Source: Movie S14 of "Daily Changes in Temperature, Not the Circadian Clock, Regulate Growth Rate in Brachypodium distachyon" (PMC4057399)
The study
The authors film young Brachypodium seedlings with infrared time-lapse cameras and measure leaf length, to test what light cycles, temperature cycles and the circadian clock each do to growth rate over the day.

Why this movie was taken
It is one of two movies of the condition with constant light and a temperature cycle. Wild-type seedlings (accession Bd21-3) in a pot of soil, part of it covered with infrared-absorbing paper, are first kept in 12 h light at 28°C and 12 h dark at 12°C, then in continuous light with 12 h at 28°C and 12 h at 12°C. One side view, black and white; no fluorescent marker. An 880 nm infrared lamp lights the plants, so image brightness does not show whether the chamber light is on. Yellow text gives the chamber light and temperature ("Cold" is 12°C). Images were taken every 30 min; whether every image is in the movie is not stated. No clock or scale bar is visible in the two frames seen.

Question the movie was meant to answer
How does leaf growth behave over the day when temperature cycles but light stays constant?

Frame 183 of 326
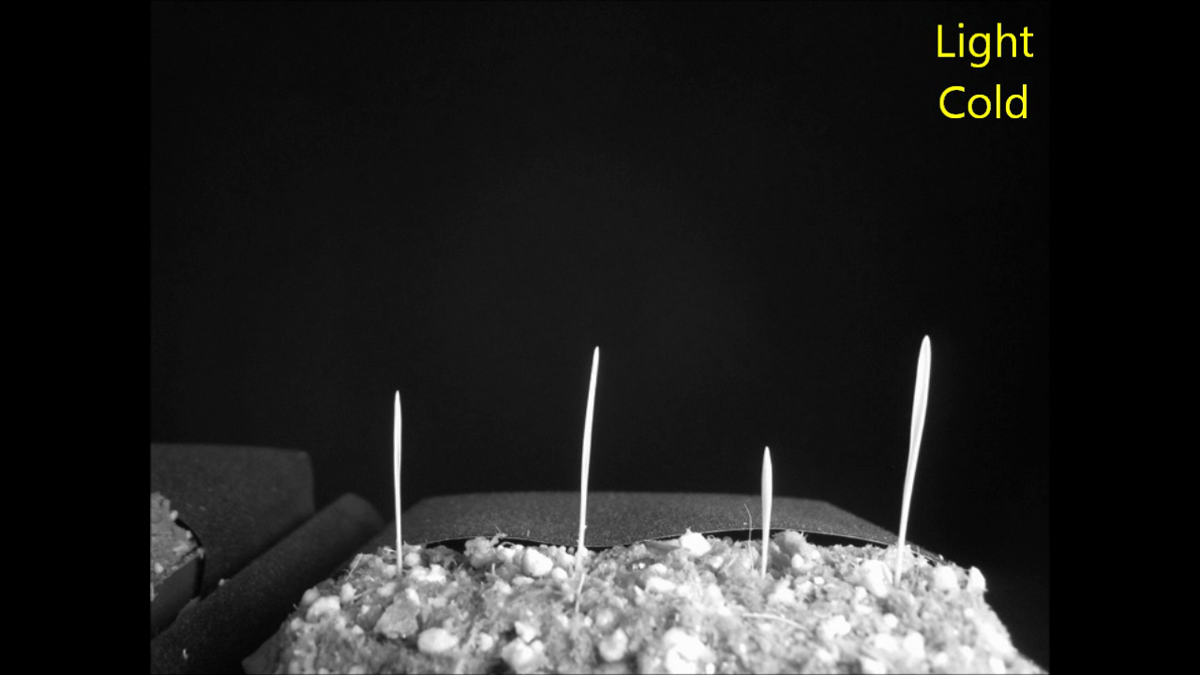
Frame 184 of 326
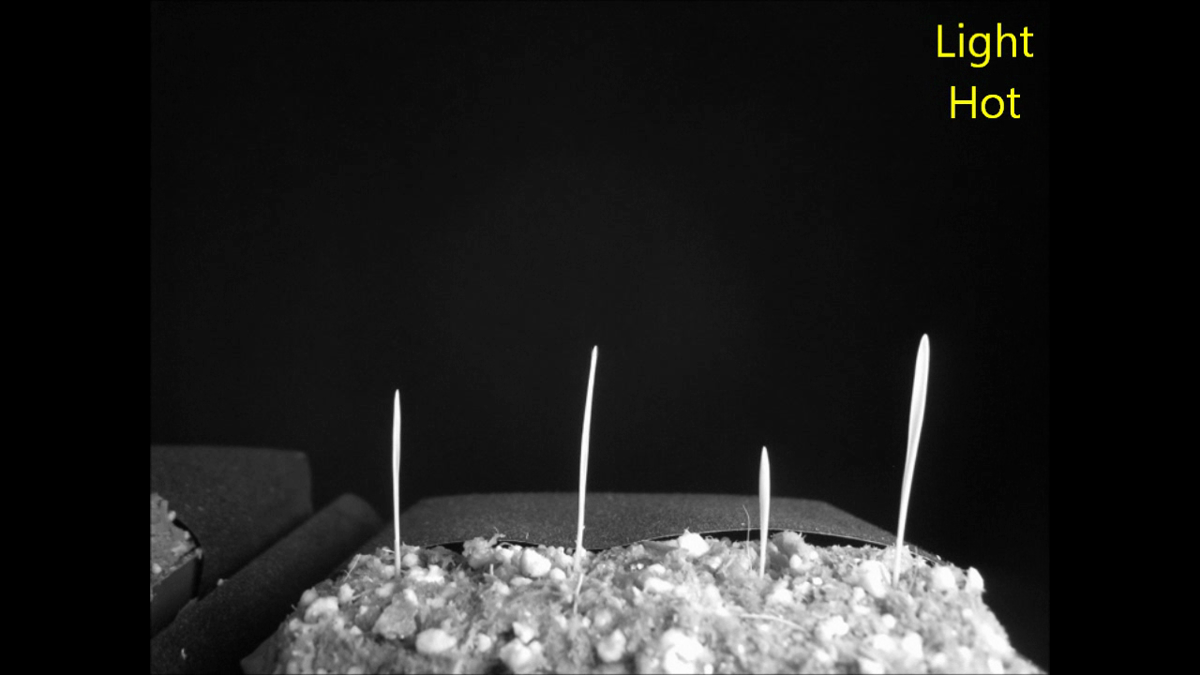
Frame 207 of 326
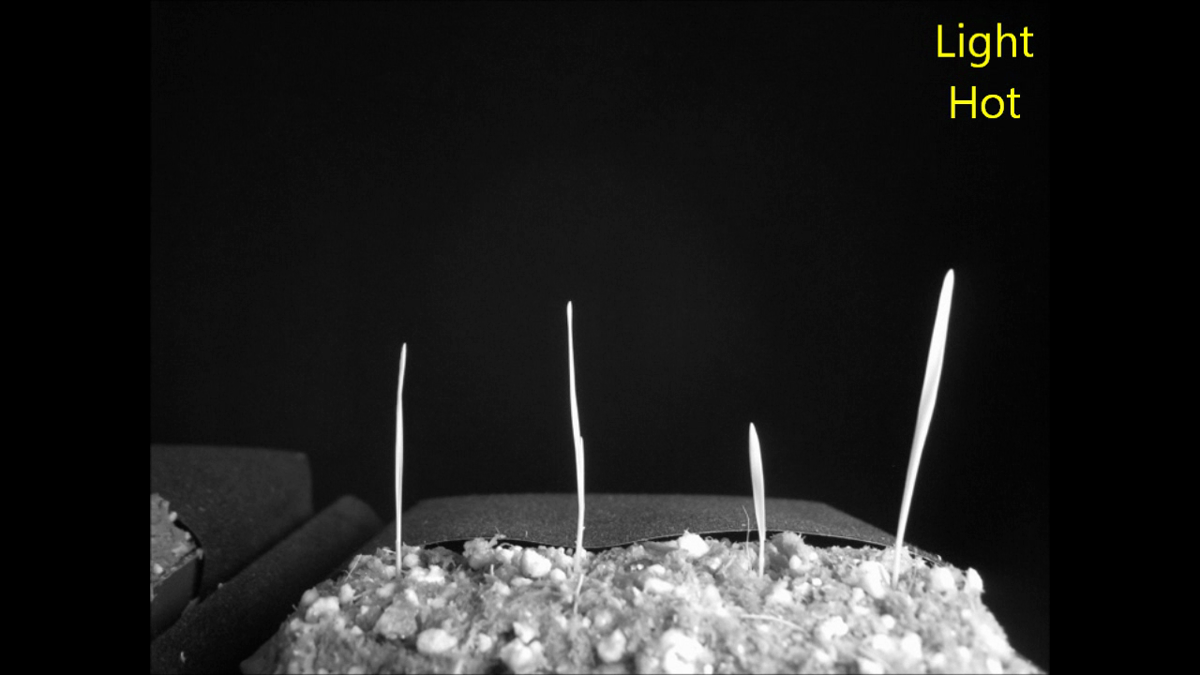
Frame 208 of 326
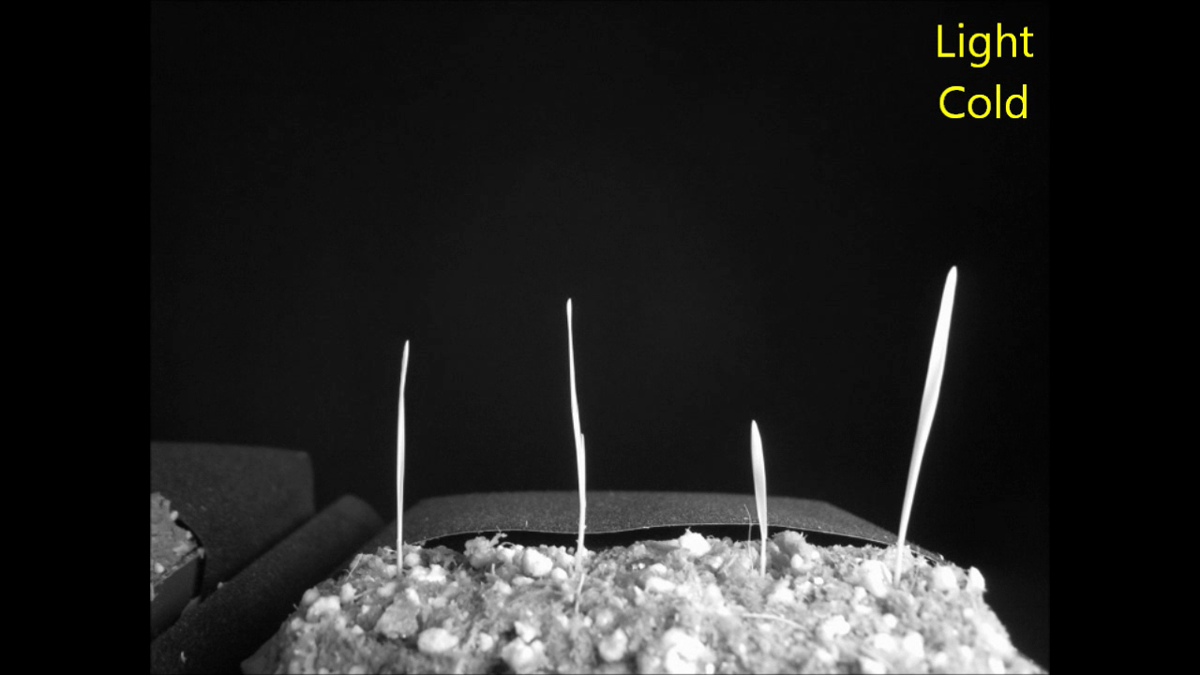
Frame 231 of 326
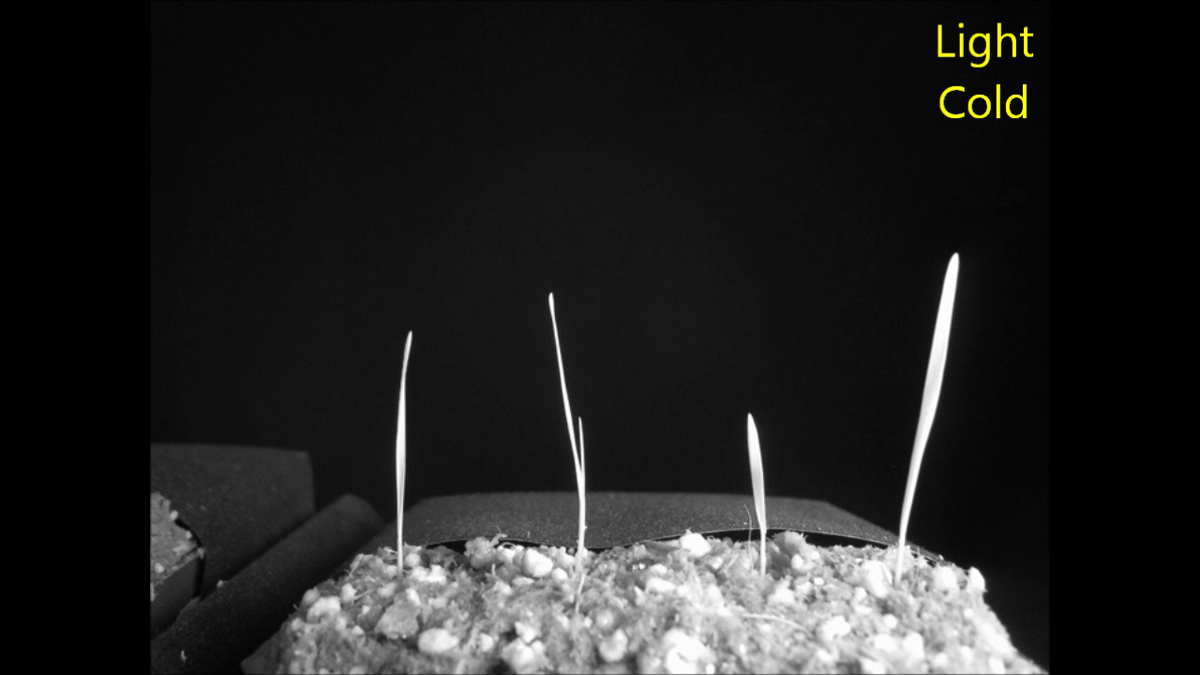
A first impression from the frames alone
Blade opening jumps within one image of warming, faster than its cold drift and separable from elongation. Seen: the first leaf beside the bent strand stays almost upright through lit cold 160-183 and begins tilting at warming (184-196). At 231-232 and 279-280 its tip, and that of the middle first leaf, swing outward in a single 30 min image by more than the pot shift. By my rough reading, the swing at 280 equals what the leaf beside the bent strand had drifted over most of the preceding cold. Opening then largely finishes by about frame 288 and nearly stops, although warmth continues. These first leaves hardly elongate by then. At 280 the right-edge blade moves to the opposite side from the other two, which argues against one airflow direction or a pot tilt. Inference: the joint has its own fast temperature-triggered response, through turgor, wall loosening or a hormone, and it adapts while elongation stays at a steady warm rate. A change in transpiration or fan speed at the switch is the main rival.

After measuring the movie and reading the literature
Grass blades jump at abrupt chamber switches
Blades of young Brachypodium leaves often tip by about a degree within an hour of an abrupt chamber change, but they do so at lights-off with temperature held constant as well as at warming, and in the replicate warming movie they more often moved inward than outward, so this is not shown to be a temperature response of the joint.

A grass leaf opens when its blade swings away from the sheath at a collar-like joint. The first reader saw blades jump outward in the first image after warming and proposed a fast temperature response of that joint. The control that would settle the cause, a dead blade at fixed humidity, does not exist here, and water status was never measured.

In the main movie the jump is real in two of three shoots. At image 280 they tilted 1.17 and 1.31 degrees in one image, against a cold drift near 0.15, and the excess faded over about four more images. By a uniform test, 4 of 6 warming events gave an outward step and 0 of 6 cooling events did; away from switches, 27 of 800 windows pass. Scene rotation is excluded, and tip drop fits a tilt. The opposite jump of the right-edge blade is below the test's cut-off. The 280 step is about a third of the previous cold drift, not most of it. In the earlier warm period opening sped up late, so 'adaptation' is not general.

The interpretation does not survive the other movies. In replicate S13 only 1 of 8 warming events was outward and 4 were inward. In S17, where warming coincides with lights-off, 0 of 4 responded, though those blades were young. In S7 and S8, at constant 28C, 9 of 16 lights-off events gave outward steps, 3 inward (all one S7 plant) and 4 none. So a temperature change is not needed, and at warming the sign is not fixed.

Lights-on is mixed: inward in 4 of 6 events in S8 but outward in 3 of 6 in S7. One S8 blade closed by 1.6 and 2.0 degrees and then partly reopened. In 3 of 3 S8 plants the next leaf gained an extra 0.6-0.8 px in the same image as lights-off at 308, with the soil still. That favours a brief change in leaf water status, but this is inference at about 40%. Growth or wall creep is a serious rival for warming, and airflow remains untested. 'Constant' light also brightened on warming.

The paper reports no blade angles: text, Figures 2, 4 and S1 were checked, and leaves were measured before they bent. The nearest paper opened describes daily leaf-angle change in field maize. What is left as new is the half-hour step at controlled switches, mainly lights-off at constant temperature, in six plants of two movies. One-minute imaging at fixed vapour pressure deficit beside a dead blade would test it.

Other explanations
Joint-specific temperature response with adaptation (about 10%). For: S14 4 of 6 outward at warming, 0 of 6 at cooling. Against: S13 1 of 8 outward and 4 inward; S17 0 of 4; lights-off steps at constant 28C.
Warming-driven growth or wall creep (about 25% for S14). For: no step back on cooling; growth depends on temperature. Against: burst fades in 2-3 h at steady warmth, and later drift is about -0.12 versus -0.16 deg/image in the preceding cold for the x~580 blade; does not explain lights-off.
Airflow, fan or vibration (about 15%). For: untested; would explain mixed signs and switch timing. Against: decay over several images, opposite directions in two S7 plants at 308, leaf-2 length change in 3 of 3 S8 plants.
Hidden light change: Figure S1G shows lamp output about 58 in cold and about 63-74 when hot, so warming is also a light rise. Lights-on tended inward in S8 but not S7, so the sign is not decisive.
Twist of unrolling or twisted blades: unlikely for x~580 at 280 (tip drop); not excluded in S13, whose blades are twisted.
Push by leaf 2: speed curve does not match in the one shoot tested.
Pot or camera shift: excluded at 280 in S14 and in S8 at 260-308.

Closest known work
Nearest opened: PMC8441379 (passages): field maize laser scans every ~2 h; leaf inclination and other traits vary over the day, temperature correlates with most leaf traits, patterns differ under cold stress. Same: daily grass leaf angle tied to environment. Differs: field, no controlled steps. What is left as new: half-hour steps of Brachypodium blades at controlled switches, including lights-off at constant temperature.
PMC4057399 (opened): same movies; length only.
PMC3711007 (abstract only): leaf hydraulic conductance varies rapidly with light and temperature; no angle.
PMC11083266 (abstract only): turgor-driven pulvinus movement; different organ.
PMC12903967, PMC6801706 (abstract only): rice lamina joint, asymmetric elongation and hormones; no environmental steps.
PMC11213255, PMC3489599 (abstract only): leaf-movement imaging platforms.
From memory, untested: lights-off bursts of grass leaf elongation are a known hydraulic effect.

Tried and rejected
Went against a simple reading: S13 warming 4 inward of 8; S17 warming plus lights-off 0 of 4; S7 P1 inward at 3 of 3 lights-off; S7 lights-on 3 outward of 6; S7 P5 at 212, S7 P2 at 260, S8 P1 at 212 and 260 none by the lower-blade test; two S8 lights-off events (P4, P5 at 212) had no baseline. Cooling gave 3 inward of 12 in S13 and S14, mostly a fast drift slowing down.
Method limits: a threshold set after seeing the data; few plants, repeated events per plant; side-view projection; S7 blades overlap leaf 2, giving noisy fits. S13 P1, counted inward, is a leaning blade without a visible open joint at 232. Sheath angle at x~760 too noisy. Leaf-2 tip of x~580 unreliable near 280. S7 leaf-2 tracking failed, and S8 leaf-2 tips before 261 in P4/P5 are artefacts. S13 P1 after ~283 and S8 P5 upper half after ~303 not used. S17 upper-half steps at 259-260, toward upright, begin one image before the label; not used.

